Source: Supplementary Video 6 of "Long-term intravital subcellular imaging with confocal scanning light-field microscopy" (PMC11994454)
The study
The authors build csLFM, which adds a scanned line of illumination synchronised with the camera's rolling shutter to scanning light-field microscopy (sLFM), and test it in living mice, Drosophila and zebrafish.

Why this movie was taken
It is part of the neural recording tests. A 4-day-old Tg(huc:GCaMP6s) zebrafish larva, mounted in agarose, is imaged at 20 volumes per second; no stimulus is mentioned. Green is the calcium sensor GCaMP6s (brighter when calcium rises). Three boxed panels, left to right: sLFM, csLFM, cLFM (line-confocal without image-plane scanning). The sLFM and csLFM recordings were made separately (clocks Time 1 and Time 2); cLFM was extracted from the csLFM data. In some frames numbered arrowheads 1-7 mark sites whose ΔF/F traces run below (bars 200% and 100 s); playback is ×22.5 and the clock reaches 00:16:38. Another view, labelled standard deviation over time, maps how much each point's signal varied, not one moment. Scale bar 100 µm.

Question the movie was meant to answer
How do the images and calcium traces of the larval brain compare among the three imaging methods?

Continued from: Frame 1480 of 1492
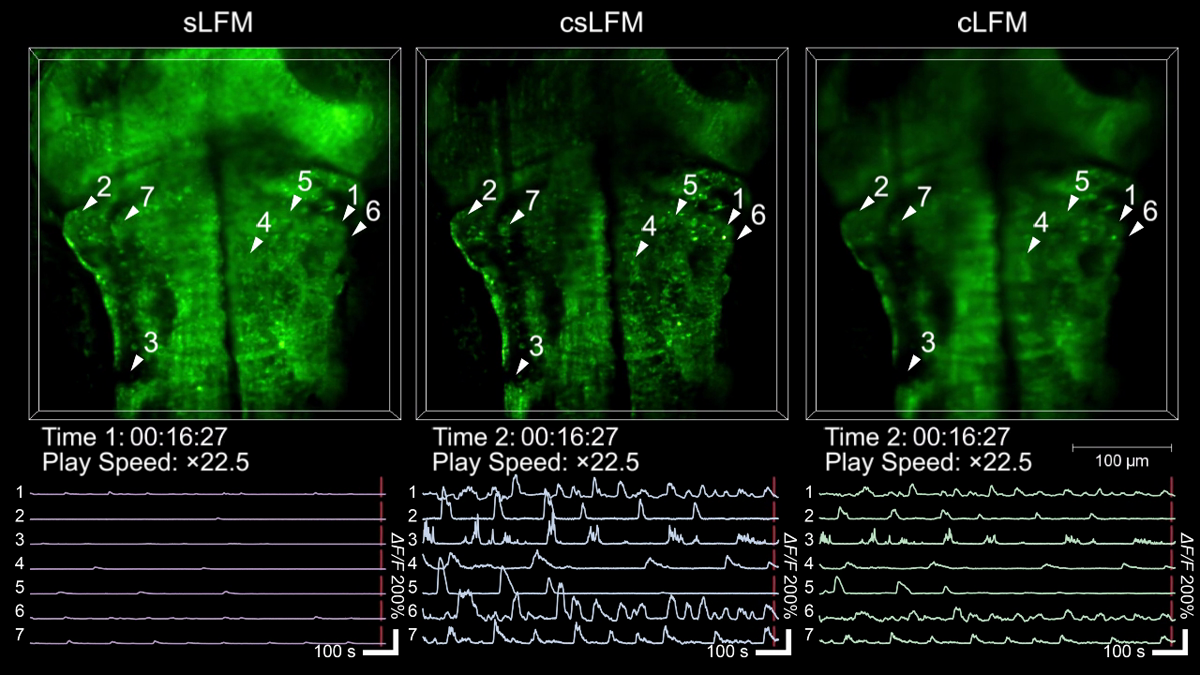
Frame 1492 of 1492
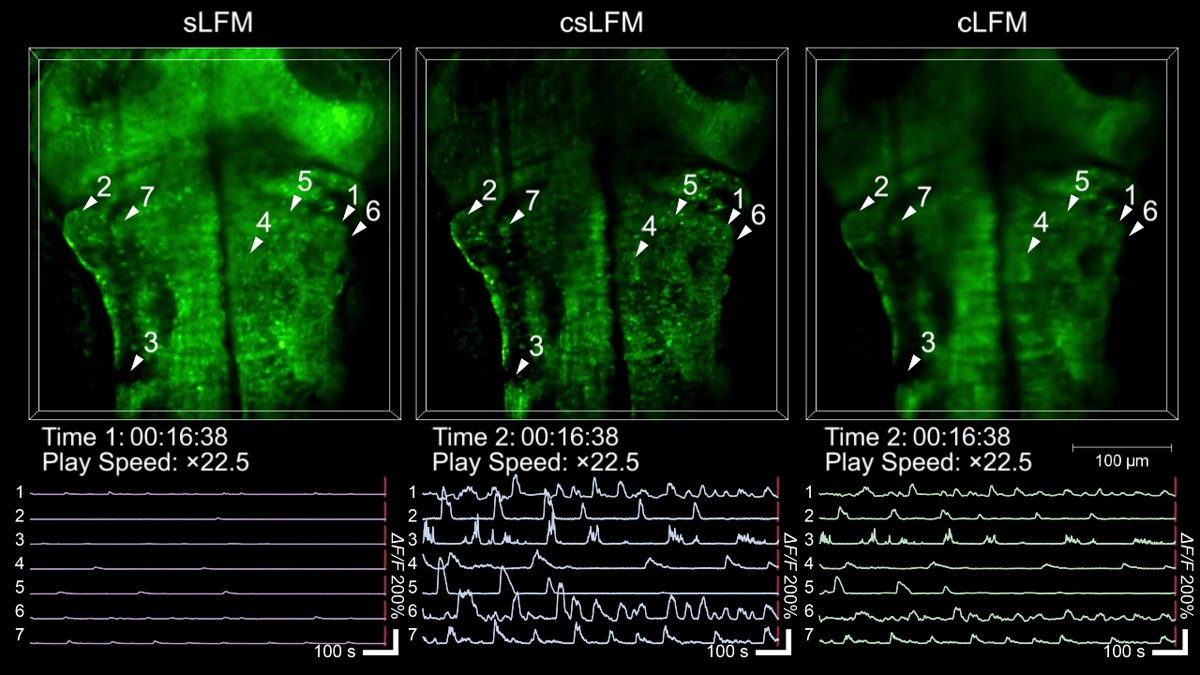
The hindbrain's last episode on the lateral cluster's side winds down before the recording stops. In csLFM, neurons near sites 1 and 6 and further back on that side are bright at 16:27, still stand out at 16:33 and are much dimmer by 16:38. They fade roughly in place, so this stretch adds no support for activity passing along a column. Fading over several seconds is slower than the decay of GCaMP6s after a brief burst, so firing probably tapers off, through adaptation or inhibition, with calcium clearance adding to the tail. Sites 1 and 7, on opposite sides, both fall from late peaks in their traces, which again argues against strict alternation.

In the separate sLFM recording, the bright posterior spot and its crosswise streaks stay steady, as in the earlier held view. That favours strong expression or persistently high calcium over a transient. cLFM shows the csLFM fading only faintly, leaving csLFM the clearest cell-by-cell record.

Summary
The larval hindbrain is spontaneously active, with small groups of neurons taking turns. Firing admits calcium, which brightens GCaMP6s. The variability map (frames 37–334, no running time) shows sparse active cells: a dense lateral cluster behind the fold, and columns further back on both sides. The fluorescence view (frames 361–382) holds one moment, in which midline cells are bright although they varied little, so brightness and activity differ.

Once the clock runs, many cells dim within about ten seconds, perhaps after a response to light onset. The cluster then proves to hold at least two intermingled groups in csLFM. The group around site 5 fires near 0:45 and 3:40, more weakly near 5:50, and then almost stops. The group around sites 1 and 6 fires at 1:40–2:30, 4:15, 6:22, 7:05, 8:05, 9:15, 10:15, 11:35, 12:24, 13:07 and 16:02, with smaller rises between, and its episodes shrink by about half. A posterior group across the midline fires near 1:20, and a posterior set on the cluster's side near 3:20, 4:50, 6:43, 8:32 and 11:15. Synchrony within groups suggests shared input or recurrent excitation, which is untested. Left and right neither alternate nor exclude each other clearly; a site 7 cell and the cluster rise together at 15:57. Transients lasting tens of seconds outlast sensor decay and suggest sustained or repeated firing.

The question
The movie answers this partly. csLFM separates about 25 soma-sized spots in the cluster, where cLFM shows fewer than ten blobs (frame 187). cLFM keeps the timing of both cluster groups at roughly half the csLFM amplitude (frames 565–1492). Because both come from one recording, the same neural events are being compared. sLFM resolves about ten cluster cells above strong haze, and its ΔF/F traces are nearly flat. The cells were not silent: an sLFM group in the same part of the cluster also fires synchronously, for example near 9:05, so background raising the baseline is the likelier cause. Slow fading of that bright background also adds to the sLFM variability map. The separate recording cannot exclude different activity, however, and no electrical recording confirms which traces are most accurate.

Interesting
1. The site 7 cell fires about every 75–145 s in csLFM (near 1:22, 3:23, 5:14, 7:10, 8:50, 10:03, 11:21, 13:45 and 16:08), and site 7's small sLFM bumps recur at roughly 95–130 s. Recurrence in two recordings suggests a slow intrinsic rhythm or changing behavioural state. Confidence is moderate, in one larva. Longer recordings with tail-nerve activity, then silencing of candidate inputs, would test it.

2. The site 5 group gives no strong episode after about 6:10 while neighbours within tens of micrometres keep firing, and site 5 also falls silent after three events in the separate sLFM recording, near 9:10. Because it was active early in both recordings, the silence following whichever came first was reversible, which makes lasting damage unlikely. Light adaptation, loss of input or selective inhibition are possible. Repeating the recording after dark intervals, with a stable reference dye, would separate these.

3. Site 3's brief bursts differ from the slow transients elsewhere, and it lies at the brain's edge. They come from a compact, soma-sized spot that brightens in place while the rest of the brain shifts hardly at all, so real bursts, perhaps motor-related, are likelier than movement of a bright boundary. I am fairly but not fully sure. A calcium-insensitive red label, or paralysis with motor-nerve recording, would settle it.

